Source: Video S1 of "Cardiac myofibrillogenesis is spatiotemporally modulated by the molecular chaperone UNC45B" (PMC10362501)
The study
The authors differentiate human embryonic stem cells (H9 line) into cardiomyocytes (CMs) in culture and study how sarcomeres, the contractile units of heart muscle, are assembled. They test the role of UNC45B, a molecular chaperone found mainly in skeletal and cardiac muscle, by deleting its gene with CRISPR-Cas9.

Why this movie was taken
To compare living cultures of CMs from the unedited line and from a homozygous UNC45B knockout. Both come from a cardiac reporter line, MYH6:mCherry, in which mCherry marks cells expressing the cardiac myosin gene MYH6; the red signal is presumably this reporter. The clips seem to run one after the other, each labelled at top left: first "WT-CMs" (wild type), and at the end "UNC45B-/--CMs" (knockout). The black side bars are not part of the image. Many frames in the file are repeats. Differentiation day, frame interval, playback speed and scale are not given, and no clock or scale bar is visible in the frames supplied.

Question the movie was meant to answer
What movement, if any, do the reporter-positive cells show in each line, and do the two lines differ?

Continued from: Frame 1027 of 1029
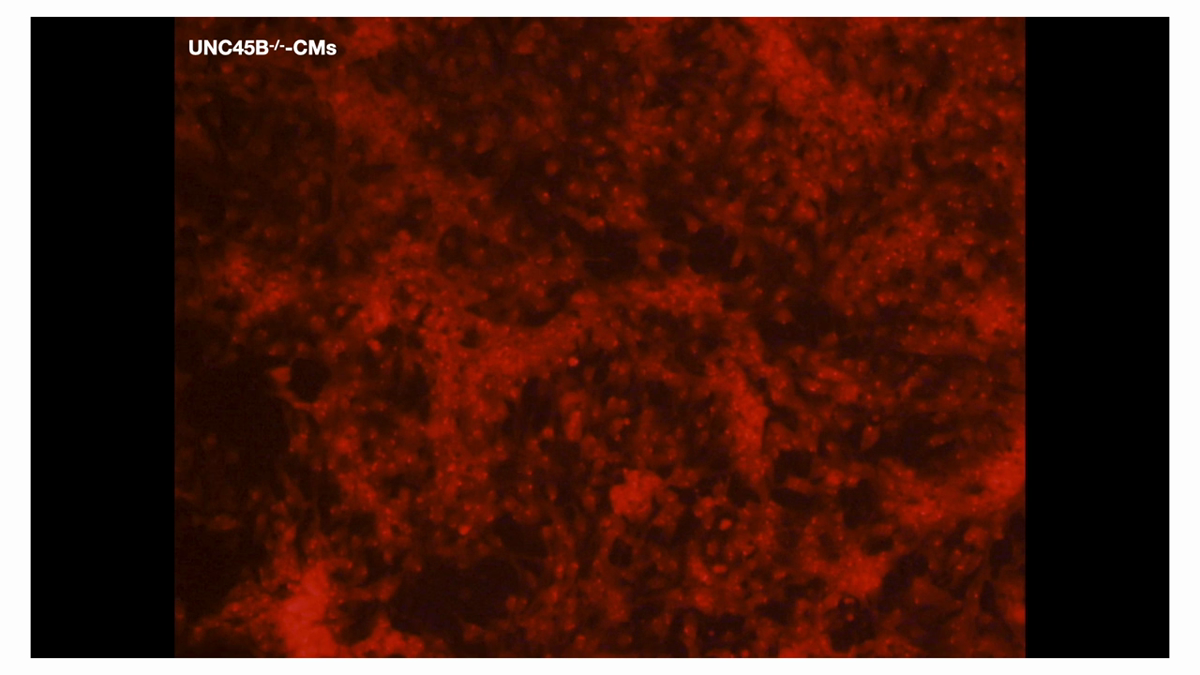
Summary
In cardiomyocytes generally, an action potential raises calcium, calcium lets myosin pull on actin, and cell junctions carry that pull through the tissue. The MYH6:mCherry reporter shows cardiac identity, so only tissue displacement reveals the beat.

After a held opening image (to about frame 40), the wild-type cells form a near-continuous sheet that contracts and recoils about 30 times by frame 513, once every 16 frames or so. It returns to nearly the same outline, which suggests full relaxation with elastic restoring force. Strain is uneven: the fan of cells below the central ridge moves by roughly 3% of the field's width, the far left margin hardly at all. The regions move in a fixed order: tissue above the ring of cells atop the ridge first, then the ring, then the ridge, with the fan and left side last, about a quarter of a cycle later.

From about frame 519 to 1029 the UNC45B knockout cells still carry MYH6:mCherry but hold their shapes and spacing, without visible recoil. Without the chaperone, sarcomeric myosin probably misfolds and thick filaments fail, so the cardiac programme runs without visible shortening. The movie shows the lost motion, not that molecular step.

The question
Reporter-positive wild-type cells contract and relax rhythmically as a connected sheet, whereas reporter-positive knockout cells show no detectable movement. The two lines therefore differ. The wild-type sheet is contracted at 195, 302 and 491 and relaxed at 281 and 470. The knockout's branching band and the strand beside the round gap match across 520, 649, 766 and 1027, and no shared rhythm appears between those frames, even at a small fraction of wild-type size.

The movie answers clearly for these two fields, but only partly for the genotypes, with one field per line. A companion movie of the study, in which knockout cells re-expressing UNC45B beat, supports the link to the gene. Without a clock the rhythm cannot be given in beats per minute, and stillness alone cannot tell failed contraction from failed excitation; very small single-cell twitches could be missed.

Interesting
1. Wild-type regions move in sequence: at 173 the ring is displaced while the fan is not, and at 259, 323 and 449 the ring has reopened while the fan is still drawn up. Tissue above the ring even swings slightly past rest while the fan pulls. The order repeats in nearly every beat, so confidence in the lag is fairly high; its cause is open. It could be conduction delay, different relaxation speeds or passive stretch by neighbours. In other cardiomyocyte sheets the contraction pattern did not simply follow the electrical wave [PMC7511828]. Fast voltage or calcium imaging with motion tracking would separate them.

2. Knockout cells look compact and poorly aligned, around reporter-poor gaps (520), whereas wild-type cells are elongated and run together (1). Lost contractile tension may prevent alignment. I am fairly sure of the difference in these fields but unsure of its cause, since density, differentiation efficiency, focus or magnification could differ. The beating rescued culture in the companion movie forms broader continuous bands but still has gaps, so beating and gap-free coverage need not go together. Density-matched cultures and wild-type cells treated with a myosin inhibitor would test it.

3. Small bright points persist across the knockout culture from 520 to 1027. They could be dying cells, rounded cells or reporter aggregates; stress from misfolded myosin is a speculative cause. Confidence is low. Viability dyes, nuclear stains and markers of aggregates and myosin, compared with wild type, would identify them.

